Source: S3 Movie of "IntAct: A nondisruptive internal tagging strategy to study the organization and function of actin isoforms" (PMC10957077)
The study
The authors insert small epitope tags inside the actin protein, between residues T229 and A230, to follow individual actin isoforms, and test how the tagged actin behaves in human cells and yeast.

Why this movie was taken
It is one of three live recordings of actin at lamellipodia, used to compare parental cells with tagged cells. Here the cell is a human HT1080 fibrosarcoma cell, CRISPR knock-in, homozygous for β-actin carrying the internal ALFA tag. It was transfected with Lifeact-GFP, which labels filamentous actin in general and does not distinguish isoforms or tagged from untagged actin. The other two movies show parental cells with Lifeact-GFP and ALFA-β-actin cells with a GFP-fused ALFA nanobody. Single panel, greyscale, Airyscan microscopy (Zeiss LSM880, 63× oil objective), one image every 5 s; the printed clock runs from 5 to 375 s. Scale bar (upper right) 4 µm; the bar under the clock appears to be a progress bar.

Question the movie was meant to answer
How does actin at the cell edge move and change over time in cells whose β-actin carries the internal tag?

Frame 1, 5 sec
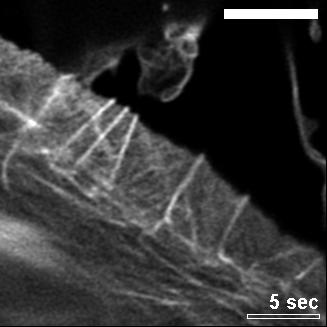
This is the front of a fibrosarcoma cell whose β-actin all carries the ALFA tag, though Lifeact-GFP reports total filamentous actin, so γ-actin filaments contribute too. The cell has spread a lamellipodium, a band about 3 µm deep whose fine, even mesh fits the branched network that the Arp2/3 complex builds in other cells. Bright, straight rods cross it and end at the margin. These are probably microspikes, bundles of parallel filaments held by crosslinkers such as fascin, and they barely project beyond the membrane. Behind the band, the actin gathers into knots and then into arcs and cables running roughly parallel to the edge, as expected of a lamella where myosin II compacts older filaments.

In such networks, filaments normally elongate against the membrane, the mesh flows rearward, and cofilin-driven disassembly returns monomers to the front. The tag could disturb any of these steps by altering how actin binds formins, profilin or cofilin, so the movie tests whether the edge still works.

At 5 s the architecture is in place: the tagged cell has a continuous mesh, several microspikes and a distinct lamella. Ring-like and curved membrane folds, perhaps from neighbouring cells, lie across the gap. One frame cannot show whether the edge is advancing or how fast actin turns over.

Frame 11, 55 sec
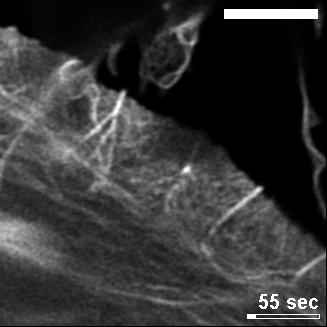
Within 50 s the edge advances by roughly 0.5–0.7 µm, so filaments are elongating against the membrane in the tagged cell, with a few quick local changes rather than uniform growth. The three neighbouring microspikes slide along the margin until their tips meet at about 30–40 s. They then zip together from the tip backward, forming a branched bundle by 55 s, while their rear ends stay apart. Crosslinkers such as fascin probably hold the merged shafts together as growth continues at the shared tip.

The next microspike along the edge develops a knot midway from about 30 s and buckles, probably because rearward flow pushes its front half against a rear half that the lamella holds back. Between 45 and 55 s its front half and about 3 µm of the mesh around it dim together, leaving a bright clump and a bent tail. Mesh and bundle fading in step within 10 s suggests that the membrane is lifting out of focus, although loss of filaments would look similar in a single plane. Farther along, another microspike persists and brightens, its curved base joining a new arc at the lamella boundary.

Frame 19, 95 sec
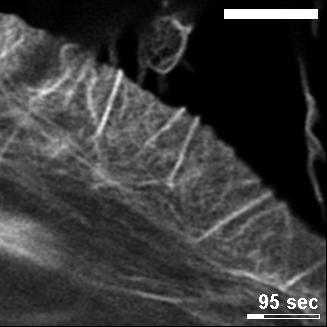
The tagged cell keeps polymerizing at its margin while older actin flows back. The knot on the once-buckled microspike is a natural tracer: it travels about 1 µm rearward in 40 s to the lamella boundary and dims, while the edge ahead advances roughly 0.5 µm. Filaments there must therefore have added about 1.5 µm, or some 2 µm/min.

That microspike and its surrounding mesh are visible again at 60–65 s, too quickly for regrowth, which supports membrane lifting as the cause of the fading.

The merged bundle becomes one straight shaft as its fork moves back by over 1 µm, through flow plus probable further zipping, and its rear legs fade, consistent with disassembly. From about 65 s a new microspike appears at the margin between the merged bundle and the once-buckled microspike, close to the latter, and lengthens rearward, as expected if barbed ends stay at the membrane. Near the lamella, a transient cable links the bundle's foot to the knot, suggesting that old bundles are recycled into arcs.

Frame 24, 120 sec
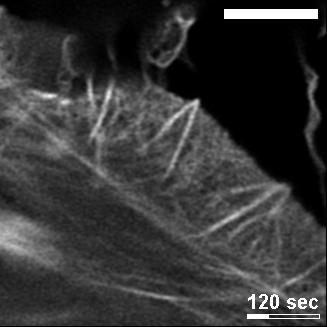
The tagged cell again brings microspikes together at their tips while its edge keeps growing, so the earlier merger was not a one-off. This time the newer microspike and the once-buckled one share a tip by about 110–115 s. The newer shaft leans along the margin and slides in the direction it leans by roughly 0.6 µm, as expected if tilted filaments elongate against a moving membrane, while the once-buckled microspike stays almost in place. The newer shaft bends into the junction, suggesting that crosslinkers or tip proteins hold the barbed ends together, but the shafts have not zipped. Farther along, another group converges by 115–120 s. The intervening edge advances roughly 0.4–0.6 µm in 25 s.

On the other side, around the earlier merged bundle, the margin blurs and dims from 110 s, while a short, bright actin fold intensifies farther back. Membrane there is probably lifting into a ruffle, though local retraction could contribute. The cable that had run from that bundle's foot toward the knot fades, consistent with disassembly or dispersal of older actin.

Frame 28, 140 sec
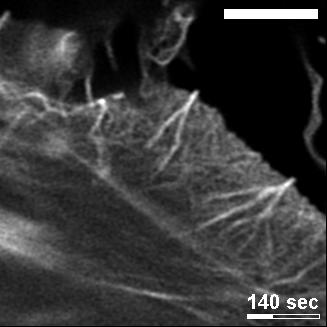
The tagged cell's edge now does opposite things along its length. Around the two convergent microspike groups, polymerization still outpaces rearward flow, and the margin advances about 0.3–0.5 µm in 20 s. Both groups, previously joined near their tips, gain a shared shaft; in the first group, made of the newer and the once-buckled microspike, it reaches roughly 0.8–1 µm. That is close to the 0.7 µm expected from the earlier 2 µm/min estimate, so assembly at the shared tip with rearward flow may explain most of it, with some zipping by crosslinkers such as fascin.

Around the earlier merged bundle, the margin withdraws: its tip moves back about 0.8 µm, fastest in the first 10 s, while its foot stays near the lamella boundary and the shaft kinks as if compressed. A bright actin rim develops along this receding margin, so real withdrawal probably accompanies the lifting, with the sheet folding into a ruffle. The front of a neighbouring microspike is left outside the margin as a thin process that barely moves, perhaps now acting as a retraction fibre anchored to the substrate.

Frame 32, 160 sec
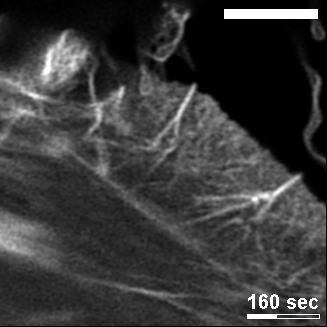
The edge of the tagged cell keeps its split behaviour. Both convergent microspike groups lengthen their shared shafts to about 1.5 µm. The first gains roughly 0.7 µm in 20 s as its tip advances about 0.3 µm and its fork moves back about 0.5 µm. This again fits tip assembly plus rearward flow at about 2 µm/min, although zipping may contribute. Its rear legs bend, and a thin cable now links their base to the kink in the merged bundle, probably drawing old bundle actin into a transverse arc.

The margin at the second group dims over about 3 µm of edge at 145–150 s and recovers by 155–160 s with its shaft intact. A brief lift therefore starts here, well away from the receding zone.

Retraction at the merged bundle slows: its tip withdraws only another 0.2–0.3 µm, while the convoluted rim gives way to a straighter cable, perhaps tensed by myosin II. A blurred patch outside this margin brightens and resolves into a mesh with sharp ridges, probably a folded sheet descending into focus, either a ruffle or a neighbouring cell's lamella, so its brightening need not mean new assembly. The thin process left outside now meets this sheet, so it could bridge the two membranes.

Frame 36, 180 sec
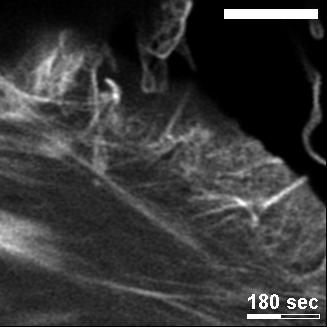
The tagged cell's lifting margin now seems to spread sideways to the first convergent microspike group. That bundle's tip stalls while its fork drifts back almost 1 µm, consistent with assembly still roughly balancing rearward flow. Mesh nearest the already retracted zone dims first; between 175 and 180 s the bundle's front and neighbouring margin also blur, as actin brightens at its foot. This repeats the sequence seen around the merged bundle from 110 s, so the sheet is probably lifting into a ruffle rather than depolymerizing within 5 s. Within the retracted zone, a short bright spike curls into a hook, and the merged bundle's remaining shaft lines up with the thin process left outside.

The second group's shaft keeps growing, from about 1.5 to 2.2 µm, again near 2 µm/min. From 170 s, however, its base parts from the bending rear legs. Cofilin severing, strain from flow or lost crosslinks could explain this; tip growth evidently does not require that connection. Between the groups, a new slanted microspike forms at the margin by 175–180 s, so bundle initiation continues beside the lifting edge.

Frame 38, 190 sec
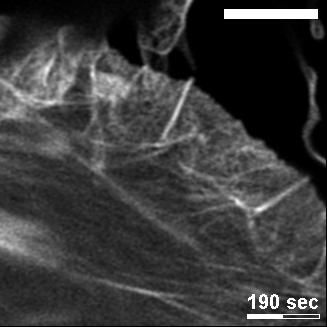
The tagged cell lays its lifted front back down, restoring a broad, continuous lamellipodium. A faint mesh enters the vacated area by 185 s, and by 190 s a sharp margin lies over 1 µm beyond the earlier hooked spike. At about 2 µm/min, assembly would yield only 0.3–0.4 µm in 10 s, so most of this is probably existing sheet descending or unfolding. Lamella fibres blur slightly over the same seconds, so the focal plane may also have risen a little and helped bring the front into view. The hook broadens into a bright meshed patch, perhaps a fold.

The first bundle reappears straight and about 3 µm long, too intact for rebuilding within 10 s, so it probably survived the lifting. The tangled actin at its foot straightens into a smooth arc, as expected if myosin II tensions recycled filaments.

The second bundle gains roughly 0.4–0.5 µm, close to the earlier rate, while its base moves back and rejoins the bent legs. Its separation was thus temporary, making permanent severing less likely; rearward flow or renewed crosslinking could close the gap.

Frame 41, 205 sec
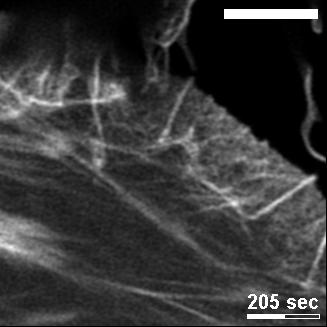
The tagged cell's restored front stays visible only briefly: by 200–205 s the margin ahead of the merged bundle's shaft blurs and dims again, over about 2 µm of edge. Lamella fibres sharpen abruptly in these same images, so the focal plane has probably dropped, revealing a stretch of front that stands higher than the rest rather than proving a new lift. The bright meshed patch shrinks into the end of a transverse cable, which sharpens by 205 s, perhaps a fold gathering into an actin arc tensed by myosin II. The merged bundle's forked rear and the thin process in line with it become nearly one straight shaft, through zipping or loss of one leg.

The first bundle stays about 3 µm long and dims from its tip, as expected if its front tilts upward with the raised sheet; its growth and flow may also have paused.

The second bundle keeps assembling, gaining about 0.4 µm in 15 s, close to 2 µm/min. The slanted microspike beside it swings until its tip meets that bundle's tip, repeating the tip-first convergence. Farther along, another microspike straightens and brightens, so bundling continues wherever the edge stays down.

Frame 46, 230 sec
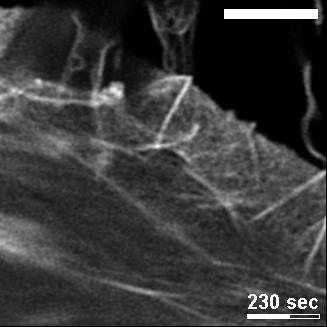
The tagged cell keeps building where its front stays down and folds where it has risen. The second bundle reaches at least 3.7 µm as its tip leaves the field, and the neighbouring edge advances about 0.4 µm. Its slanted partner fades by 220 s, through merging or disassembly.

Between the groups, a new microspike starts as a bright point at the margin at 215 s and extends back about 2 µm by 220 s. Tip assembly at 2 µm/min would add only 0.2 µm in 5 s, so crosslinkers are probably gathering existing mesh filaments, as lamellipodial filaments converge into filopodia in melanoma cells (PMC2229861), though an older faint bundle could have entered focus.

The first bundle regains brightness by 210 s as the lamella fibres soften again, so its dimming was probably tilt combined with the focus change, but its tip stalls and it barely lengthens. Beside it, a patch spreads into a bright rim joined to the tip by 230 s, probably a fold. Actin at its foot bends into a smooth arc. Around the merged bundle's shaft, the mesh gathers into transverse cables and a knot, either compacted or folded, while the shaft's rear fades, consistent with disassembly.

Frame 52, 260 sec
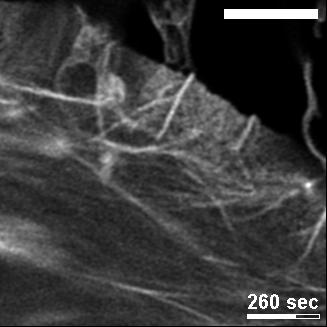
The tagged cell lays its front back down around the first bundle while lifting begins at the second. Mesh refills the vacated area, and by 255–260 s a continuous margin links the first bundle to the merged bundle's shaft. The bright rim slides about 1.1 µm rearward along the first bundle, matching 2 µm/min, so retrograde flow probably carries the fold as new or descending sheet fills in ahead. The bundle's tip barely moves and its foot parts from the arc at 255 s, consistent with rear disassembly or severing. The knot opens into a rounded mesh, so it was probably a fold rather than compacted actin.

Between the groups, a thick microspike about 1.5 µm long forms at the former bright point, probably by tip assembly plus bundling of mesh filaments.

From 250 s the margin at the second bundle blurs and recedes; the shaft dims, bends and ends in an intense spot, either actin compacted into a node or a bundle turning upward. The edge between the two groups stays bright throughout, and the second group had already lifted briefly at 145–150 s, so this episode probably has a local trigger rather than spreading from the first bundle.

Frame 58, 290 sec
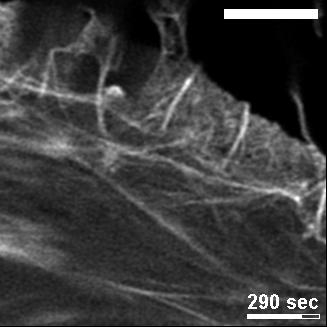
The tagged cell lays its second lifted front back down while actin behind it gathers into one long arc. Ahead of the intense spot the sheet is dark until 275 s, yet by 280 s a sharp mesh reaches about 2 µm beyond it. Assembly would give only 0.2 µm in 5 s, so existing sheet probably descended. The spot outlasts this, drifting back about 0.7 µm as the arc's end, so it is probably a compacted node rather than actin turning upward. Several lamella filaments meanwhile coalesce into the arc, as expected of myosin II contraction.

The microspike between the groups lengthens from about 1.6 to 2.8 µm, mostly as its rear flows back, again near 2 µm/min, while its tip slides toward the first bundle. That bundle's foot instead creeps forward, suggesting rear disassembly outpaces flow. From about 265 s the sheet between it and the merged bundle's shaft dims gradually, probably lifting, and the adjoining rounded fold shrinks to a compact cap.

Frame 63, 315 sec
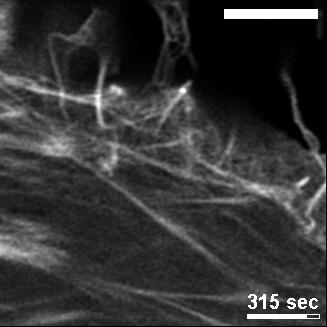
The tagged cell's front lifts again, and this time the change appears to travel along the edge. The margin blurs beside the first bundle by 295–300 s, reaches the microspike between the groups by 300–305 s, and nears the second group by 310–315 s, roughly 4–5 µm in 20 s. Adhesion or local membrane tension may be changing from place to place. The lamella also dims slowly as if focus were drifting downward, which on a tilted sheet could exaggerate the apparent travel.

The between-group microspike disappears tip first, leaving about 1.4 µm of its rear shaft sharp. Because mesh persists as haze ahead of it, tilting out of focus is likelier than depolymerization. The first bundle instead keeps a bright tip that moves back about 0.6 µm, so some real withdrawal or folding probably accompanies lifting.

Behind the front, a second cable sharpens in the mesh by 310–315 s and meets the long arc, probably as lamellipodial actin is compacted, with myosin II contributing. Near the arc's end, a curled actin fold becomes a short, straight spike.

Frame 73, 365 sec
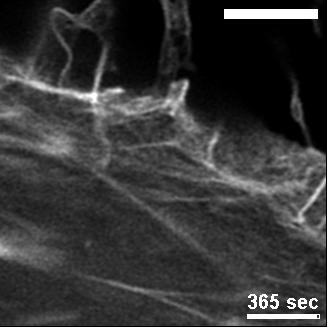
The tagged cell's lifted front does not settle back near the first bundle within these 50 s; part of it consolidates into a contractile-looking edge. Between the merged bundle's shaft and the first bundle, the mesh condenses by 340 s into a bright, concave cable. The first bundle's rear shaft blurs and disappears as this forms, leaving its tip as a short spike that widens into a box-like fold. Its filaments were probably swept into the cable, perhaps with myosin II supplying tension, although tilting could hide part of the shaft.

The merged bundle's shaft keeps its sharp front, but its rear fades behind the cable crossing by 365 s. The compact cap beside it opens and collapses repeatedly, as expected of a moving fold.

The between-group microspike shifts sideways, and its bent base joins the long arc, probably coupling it to the contractile lamella. At the second group, mesh and margin sharpen by 340 s as the nearby short spike disperses. Lamella fibres blur at 335 s, so a rise of the focal plane may account for part of this apparent settling. Just beyond, another microspike, in view since about 200 s, keeps its foot nearly fixed, moving back only some 0.25 µm, perhaps because rear disassembly offsets flow.

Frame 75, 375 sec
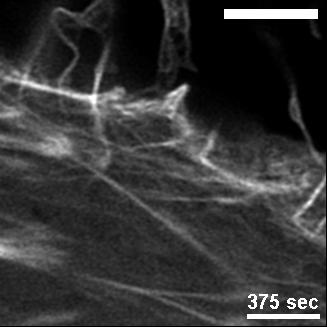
The tagged cell's front at the second group dims again, but how much the sheet itself moves is uncertain. From 370 s the margin there blurs and the mesh becomes haze that still reaches about as far out, while a thin process beside it stays sharp farther inward, so depolymerization is unlikely. Lamella fibres sharpen in the same image and the whole front darkens, so the focal plane has probably dropped beneath a sheet that was already raised; further lifting is possible but not shown.

Behind it, the long arc narrows and brightens. Its junction with the between-group microspike shifts about 0.5 µm toward the first bundle, leaving a shorter spike meeting the arc at a sharp angle, as expected if actin gathers under myosin II tension. The box-like fold closes to a point.

Over 370 s, β-actin carrying the tag has been compatible with edge growth, rearward flow, bundling and arc formation. Whether their rates are normal requires the parental recording, and untagged γ-actin may contribute.

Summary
The front of this tagged cell runs on an assembly-and-flow cycle: filaments probably elongate against the membrane, the mesh and microspikes drift rearward, and older actin disassembles or joins lamellar arcs. At 5 s, a lamellipodium about 3 µm deep carries separate microspikes. Three converge tip first and merge by 55 s; from 110 s a newer microspike and a once-buckled one do the same, while the edge advances. Over the first three minutes the edge gains about 0.75 µm/min as the mesh behind it flows back at about 1.6 µm/min, so assembly runs at 2–2.5 µm/min, as a carried knot and lengthening shafts also show.

Parts of the front also blur, and probably lift off the substrate, from 45 to 60 s, from 110 s around the merged bundle, at 145–150 s and at 180 s. They return with intact bundles too fast for rebuilding. From about 290 to 315 s the lifting travels along the edge. Behind it, filaments gather into a long arc by 290 s, plausibly under myosin II tension, and by 340–375 s part of the front has become a concave, cable-bound edge. Some blurring, notably at 200–205 and 370 s, and the sharpening at 335 s, coincide with focus steps.

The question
The movie answers this partly. It clearly shows that the edge of a cell whose β-actin is all tagged advances, flows rearward, bundles actin and forms arcs. Compare 5 with 140 s for advance and convergence, 140 with 190 s for folding and recovery, and 290 with 375 s for arc formation and collapse of part of the front.

The companion recordings put the rates in context. The parental cell's mesh flows back at nearly 3 µm/min while its edge gains only about 0.1 µm/min, and its microspikes also meet tip first; a second tagged cell, seen with the ALFA nanobody, likewise flows at nearly 3 µm/min. The slower flow here therefore need not come from the tag: this edge was advancing more, and lamellipodial flow ranges from 0.5 to 7 µm/min with cell type and state (PMC2535565). One cell per condition cannot exclude a modest effect. Lifeact reports total F-actin, so γ-actin may compensate, and Lifeact itself can alter actin dynamics. Lifting or focus change in a single focal plane can mimic disassembly.

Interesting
1. Microspikes meet at their tips before their shafts merge (30–55 s, 110–140 s), in the parental cell too, so the tag does not cause it; filopodia in melanoma cells likewise slide sideways and fuse (PMC2229861). Tip complexes may capture each other as tilted bundles slide along the membrane, with crosslinkers following. I am confident of the order, unsure of the cause. Image VASP or formin with fascin, then deplete each.

2. Lifting spreads sideways about 4–5 µm in 20 s (295–315 s), but the episodes at 145 and 250 s start on their own at the second group. Local adhesion loss or a membrane-tension change may trigger and sometimes propagate it. Spread is fairly clear in one episode, though slow focus drift could exaggerate it; the mechanism is a guess. Combine fast volumetric or TIRF imaging with paxillin and a tension probe, and vary substrate adhesion.

3. Some long lamella fibres stay nearly in place from 140 to 375 s while nearby lamellipodial actin is repeatedly reorganized. Adhesions may anchor them, although their own subunits could still exchange. I am fairly sure of the contrast, not of the anchoring. Test with photobleaching, paxillin imaging and myosin II inhibition.

